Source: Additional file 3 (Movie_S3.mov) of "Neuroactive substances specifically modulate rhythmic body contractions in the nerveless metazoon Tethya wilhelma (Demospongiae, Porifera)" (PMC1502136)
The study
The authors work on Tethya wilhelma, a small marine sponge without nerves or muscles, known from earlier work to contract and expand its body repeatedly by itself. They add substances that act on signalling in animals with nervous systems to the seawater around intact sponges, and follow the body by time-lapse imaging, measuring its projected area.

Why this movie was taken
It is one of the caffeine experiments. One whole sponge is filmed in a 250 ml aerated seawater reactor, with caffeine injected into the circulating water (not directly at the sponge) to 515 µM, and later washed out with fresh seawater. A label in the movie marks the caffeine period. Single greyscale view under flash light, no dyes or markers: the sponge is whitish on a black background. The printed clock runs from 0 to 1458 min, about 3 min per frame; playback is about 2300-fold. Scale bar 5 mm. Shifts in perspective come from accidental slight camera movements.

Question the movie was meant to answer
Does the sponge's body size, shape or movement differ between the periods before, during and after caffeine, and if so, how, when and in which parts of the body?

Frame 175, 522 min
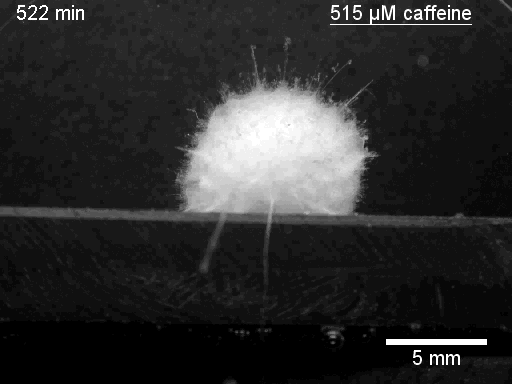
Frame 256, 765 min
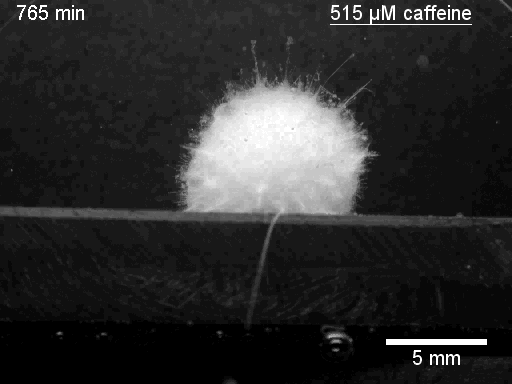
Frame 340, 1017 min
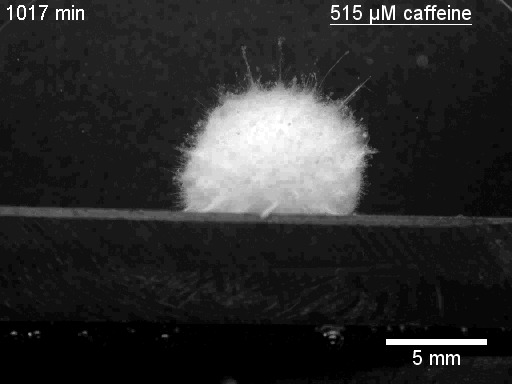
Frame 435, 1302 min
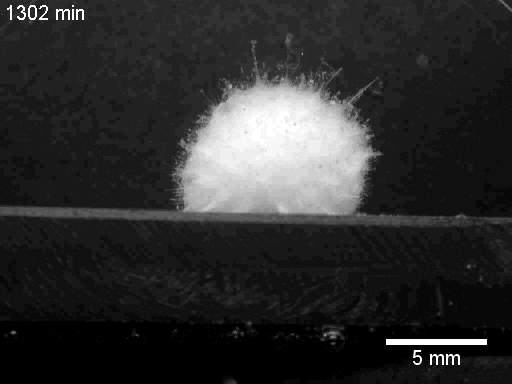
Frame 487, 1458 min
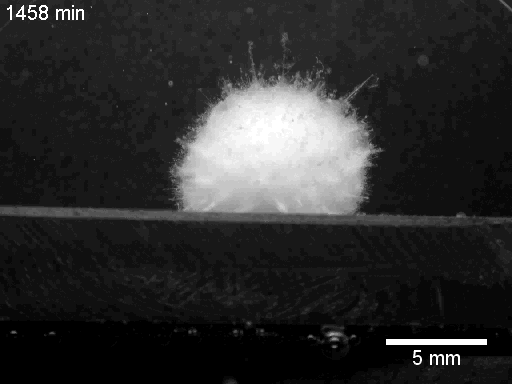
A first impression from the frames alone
The contraction clock stays regular under long caffeine while contraction depth varies about fourfold. The minima recorded in my notes from 795 min (795, 858, 918, 981, 1038, 1098, 1149, 1209, about 1264 min) are only about 51-63 min apart, averaging about 59 min. Their depths range from about 5% to 19% of projected area. My summary called this phase irregular; that holds for depth, and for the intervals between 546 and 795 min, but not for these intervals. After washout the interval lengthens to about 68 and then 78 min as depth rises to 25-29%. Inference: whatever times the contractions keeps running under caffeine, while the coupling from that timing to pinacocyte shortening, or the fraction of cells recruited, is weakened and fluctuates. The background does not predict a separation of timing from contractile output in an animal without nerves.

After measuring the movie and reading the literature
Caffeine makes a sponge's contractions weak and often lopsided
In one nerveless sponge kept in caffeine for many hours, body pulses continued about once an hour with very uneven strength, and 7 of 14 of them were clearly stronger on one side, so the movie does not establish a single steady clock driving a weakened body.

Tethya wilhelma contracts its whole body every hour or two without nerves or muscles. The first reader saw, late in a long caffeine exposure, nearly regular contractions of very uneven strength, and inferred an intact clock with a weakened link to the contractile cells. No recording here reaches clock or trigger cells, so that mechanism is untested.

The numbers hold. Nine minima from 798 to 1266 min are 51-66 min apart (mean 58.5, CV 0.10), with depths of 3.9-16.7% of area (CV 0.53), the same at three thresholds and above the 0.93% frame noise. The authors' Fig 3c shows the same dips. Undrugged sponges are equally regular (CV 0.02-0.10) but hold depth to a CV of 0.03-0.04. What changes is therefore strength.

The claim of special regularity is weak. The stretch before it has the same mean but CV 0.25, and shuffled intervals contain an equally regular run 29% of the time, though spectral surrogates rarely do (p 0.013). A stricter detection threshold drops some of the late minima.

I measured the two sides of the outline separately. Before caffeine they move together (r 0.98); late in caffeine they do not (raw r 0.17, detrended 0.47). Seven of 14 caffeine contractions from 438 to 1203 min were lopsided beyond any of 36 control contractions. At 744 min the left retracted 10.7% and the right 1.6%; at 981 min the order reversed. Each side alone is less regular than the whole.

This does not explain the uneven depth. The stronger side alone varies almost as much as the whole (CV 0.49 against 0.52), and depth does not correlate with lopsidedness (rho -0.12, n 9; -0.33, n 14). Local strength itself fluctuates, as the reader supposed. Small contractions also exaggerate lopsidedness, and late glycine shows a milder loss of correlation. Thus a single clock with variable output is neither shown nor excluded.

The second caffeine movie loses side-to-side correlation in its spasm (r 0.09), but only 1 of 3 of its later minima is lopsided, and Fig 3d, at lower caffeine, shows no lasting depth scatter.

The source paper already gives most of this: the trace, a continuing rhythm with weak contractions, spasm-like uncoordinated tissue, and trigger cells separate from contractile cells. What remains is small: two of three contractions after washout were still lopsided. That is one sponge, one view and no untreated 24-hour control.

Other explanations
(a) Reader's reading, one intact clock with fluctuating strength or recruitment (about 25%). For: whole-body interval CV 0.10 against depth CV 0.53; strength varies within the stronger side too (CV 0.49). Against: each side is less regular than the whole; the window is selected (shuffle p 0.29); deeper contractions tend to be followed by longer intervals (rho 0.61, p 0.022, n 14, 384-1203 min), but only weakly over all caffeine (0.38, p 0.087). Not excluded.
(b) Low amplitude alone makes events look lopsided (about 10%). For: late glycine events of 11-14% area reach asymmetry 0.26 and r falls to 0.57-0.68; adrenaline drug-period r is 0.50, with a 7% off-phase dip (asymmetry -0.14, lag 18 min). Against: 744 and 1266 min, where one side retracts fully (10.7, 15.2%) and the other little.
(c) Noise, lean or camera (about 5%). Against: noise 0.93%, shift <=0.06 px, same dips in Fig 3c. Some lean at 957-978 min is visible.
(d) Time in the reactor, ageing or budding rather than caffeine: no 24-h untreated movie. Against: S1 coherent to 882 min (r 0.94), S5 after washout to 1149 min (r 0.91). Not excluded; it can coexist with the above.

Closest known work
Nearest: PMC1502136 (opened; source). Same: this trace, rhythm continuing with weak contractions, spasm-like local activity, trigger cells separate from contractile cells. Left as new: the per-event left/right measures, the regular late run (which does not pass the shuffle test), and lopsidedness after washout (2 of 3). 
PMC5800844 (opened at matching passages): T. wilhelma contraction frequency unchanged from 100 to 4% oxygen; whole-body contractions cease at very low oxygen while local sub-contractions resumed. Same kind of dissociation of local from whole-body contraction; no caffeine, no left/right timing in the passages read. 
PMC11883242 (opened at matching passages): ATP and glutamate in Ephydatia contractions; no caffeine or rhythm/strength split in those passages. 
PMC9287330 (opened by word search only: caffeine, ryanodine, desynchron, uncoordinated; no match). 
Nickel 2004 and Ellwanger 2007 seen only as citations, not opened.

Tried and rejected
Rejected after testing: my first view that left-right mismatch mainly produces the depth scatter. Stronger-side depth varies as much as area, and depth does not correlate with asymmetry or lag. 
Rejected: dips as threshold, camera or codec artefacts. 
Not established: special interval regularity (shuffle p 0.29, surrogate p 0.013); independence of timing and depth (rho 0.61 in one window, 0.38 over all caffeine); excess of lopsidedness in shallow over deep caffeine events (6/8 versus 1/6, Fisher p 0.10; late only 4/5 versus 1/4, p 0.21). 
Against synchrony measures: circular-shift nulls are wide, 95% at 0.58 late, so the late r of 0.47 does not differ from chance alignment; best late lag gives only 0.53. 
Outline failures at low angles spoiled the first S2 analysis and narrower sectors were used. One script returned no output and was rewritten.

